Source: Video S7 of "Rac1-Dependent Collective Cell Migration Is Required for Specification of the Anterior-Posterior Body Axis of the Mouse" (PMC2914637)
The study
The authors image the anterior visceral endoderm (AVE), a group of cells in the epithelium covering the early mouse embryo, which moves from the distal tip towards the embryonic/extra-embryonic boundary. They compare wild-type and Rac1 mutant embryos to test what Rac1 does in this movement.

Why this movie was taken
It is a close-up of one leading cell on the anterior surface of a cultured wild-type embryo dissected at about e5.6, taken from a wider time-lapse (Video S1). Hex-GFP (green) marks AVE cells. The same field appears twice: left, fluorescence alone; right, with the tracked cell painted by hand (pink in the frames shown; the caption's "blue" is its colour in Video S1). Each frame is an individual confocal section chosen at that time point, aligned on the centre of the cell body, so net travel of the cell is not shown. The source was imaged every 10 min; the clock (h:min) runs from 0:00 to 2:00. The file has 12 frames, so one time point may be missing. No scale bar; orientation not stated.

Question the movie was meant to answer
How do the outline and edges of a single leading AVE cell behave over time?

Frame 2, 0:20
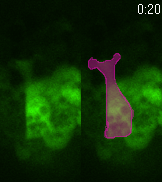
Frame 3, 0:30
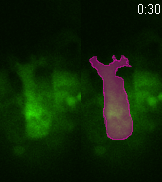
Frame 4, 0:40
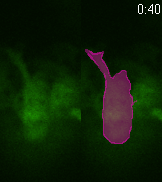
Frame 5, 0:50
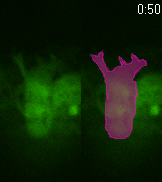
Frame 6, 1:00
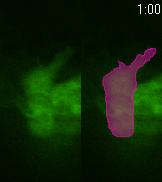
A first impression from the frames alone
Projection tips repeatedly end in a Y or T with a concave edge, as if straddling unlabelled cells. Seen: the leader's front or tip is forked at 0:20, 0:30, 0:50, 1:20 and more bluntly at 1:30, with curved, concave edges between prongs. At 0:30 one prong bends beside a dark space. Known: AVE projections can pass beneath the visceral endoderm cells ahead. Inference: the fork shape may be imposed by the outline or corners of the Hex-negative cells ahead, with the process splitting at their vertices, rather than chosen freely by the leader. If so, obstacle geometry would explain the fork-then-choose behaviour. Several fine points rest on the hand tracing.

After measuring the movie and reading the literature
Forked cell tips are real; cause unproven
The leading cell in this mouse embryo shows a clearly forked front in 5 of 12 frames, as the source paper already describes, but the movie cannot show whether unlabelled cells ahead split it, and my test of that idea came out in favour in only 1 of 3 settings in 1 of 3 movies.

The cause proposed for the fork could not be tested here: the cells ahead carry no label. The nearest proxy test favoured it in 1 of 3 settings in S3 and in none in S7 or S6.

The fork itself is seen. In raw fluorescence the leader's front is split in 5 of 12 frames (0:20, 0:30, 0:50, 1:10, 1:20), with a blunt two-horned tip at 1:30. At 1:10 the prongs read 38 and 46 against a gap of 20; at 1:20, 36 and 45 against 22. The smallest horns rest on the tracing, the left arm at 0:20 is no brighter than the gap at one row, and 0:40 and 1:00 show mainly one process.

Forked or flared tips were seen in all 5 other movies opened, though these and S7 cover only three embryos: S1, S5 and S6 share this one, S3 is a second, S13 a Rac1 mutant. The single tracked mutant cell, which does not advance, was traced with short forks in 3 of 12 frames. So advancing may not be needed for a fork, though that cell still has neighbours.

S3 is the best place to look for obstacles. There the GFP edge sags around a dark round body in frames 92-120. With distance corrected, concave stretches faced darker tissue at one threshold (-0.027 log units, p 0.005), not at the next (-0.003), and brighter tissue at the third (+0.064). Later frames were mostly darker at two thresholds, earlier frames mostly brighter. In S7 and S6 concave stretches faced brighter tissue at both thresholds, and the S7 notch was brighter than the field ahead in 5 of 5 frames. Planted dark discs were not recovered in S7 and S6, so these results do not refute the idea either. The S3 notch lies mostly between two cells, and dark bodies may be vacuoles or nuclei.

I favour protrusions made by the lamella itself, perhaps steered by neighbours (inference, about 0.6; obstacle splitting about 0.25).

The source paper reports the fork: two dynamic filopodia-like protrusions, horns in Fig 8D, this very cell in Fig 8A and Fig S9. It says projections insert between neighbours and might probe the path, but in what I read it does not tie forks to neighbours' geometry. Elsewhere macrophages branch along polygonal keratinocytes, and neutrophil-like cells split on obstacles and then choose.

What is left as new is only an untested application to AVE leaders. A membrane label in all cells, with fork points mapped on basal outlines, would decide it.

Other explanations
1. Obstacle splitting (first reader), about 0.25. Its proxy test (is tissue facing concave edges darker than tissue facing convex edges?) was in favour in 1 of 3 thresholds in S3, and in 0 of 2 in S7 and 0 of 2 in S6. S3: -0.027 log units, p 0.005 at threshold 70; -0.003, p 0.42 at 85; +0.064, opposite sign, at 100. By time in S3: sampled frames from 97 on are darker in 12 of 14 (70), 12 of 14 (85), 4 of 14 (100); frames 31-91 in 2 of 11, 1 of 11, 1 of 11, i.e. mostly against. That time split was noticed afterwards and frames are correlated, so p is optimistic. S7: +0.096 and +0.070; S6: +0.060 and +0.029, all opposite to the prediction. Discs planted at 20% darkening were recovered in S3 at 70 and 85 but not at 100, nor in S7 or S6, so those results are uninformative rather than refuting. For: the paper says basal projections insert between neighbouring cells; S3 frames 92-120 show an edge sagging round a dark disc. 2. Section choice or hand tracing, about 0.05 for the 5 main forks (raw gaps), likely for the tiniest horns. 3. Two overlapping labelled cells read as one, about 0.05; the neck looks continuous at 0:20, 0:30 and 1:20. 4. The dark spaces may be vacuoles or nuclei, not whole neighbours: GFP-positive cells contain similar dark bodies.

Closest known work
Nearest for the fork: PMC2914637 (opened): same movie, same fork, insertion between neighbours; no geometric cause or vertex mapping. Nearest for the mechanism: PMC12757058 (opened in part): macrophages in zebrafish tailfin branch following polygonal keratinocytes; directly imaged, different cell type. PMC10150694 (opened in part): neutrophil-like cells split on channel obstacles, one front then wins; artificial setting. PMC3274502 (passages opened): AVE rosettes and vertex model, protrusions mentioned, no fork origin. PMC4216468 (passages opened): review of basal AVE projections, no fork cause found. PMC11511681 (opened, keyword passages only, one hit): introduction says the specific role of the protrusions and the signals regulating them remain unknown. PMC6553843 and PMC5450328: search hits, not opened. Left as new: only the untested claim that neighbour geometry sets fork points in AVE leaders.

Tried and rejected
Plain correlation of edge concavity with intensity 5-8 px outside: S3 mean r -0.05, 0.05, 0.15 at thresholds 70, 85, 100 (negative in 12, 10 and 2 of 25 frames), against 0.15, 0.18, 0.19 for images shifted 30 min; S7 r mostly positive (up to 0.48), S6 mixed (-0.37 to 0.42); dropped because blur and moving bright cells bias it. Distance-corrected version with planted discs: threshold-dependent in S3, underpowered in S6 and S7. S7 notch versus field about 22 px ahead, 5 frames: notch brighter in 5 of 5 (17.5-23.4 against 12.5-14.4), against a visible dark obstacle, though expected from nearby GFP. Automatic prong count uses hand-painted outlines and missed the S5 mushroom tip, so it is not a rate. Following fork points in embryo coordinates by registering S7 on S1 was not attempted: S1 turns and is a projection.

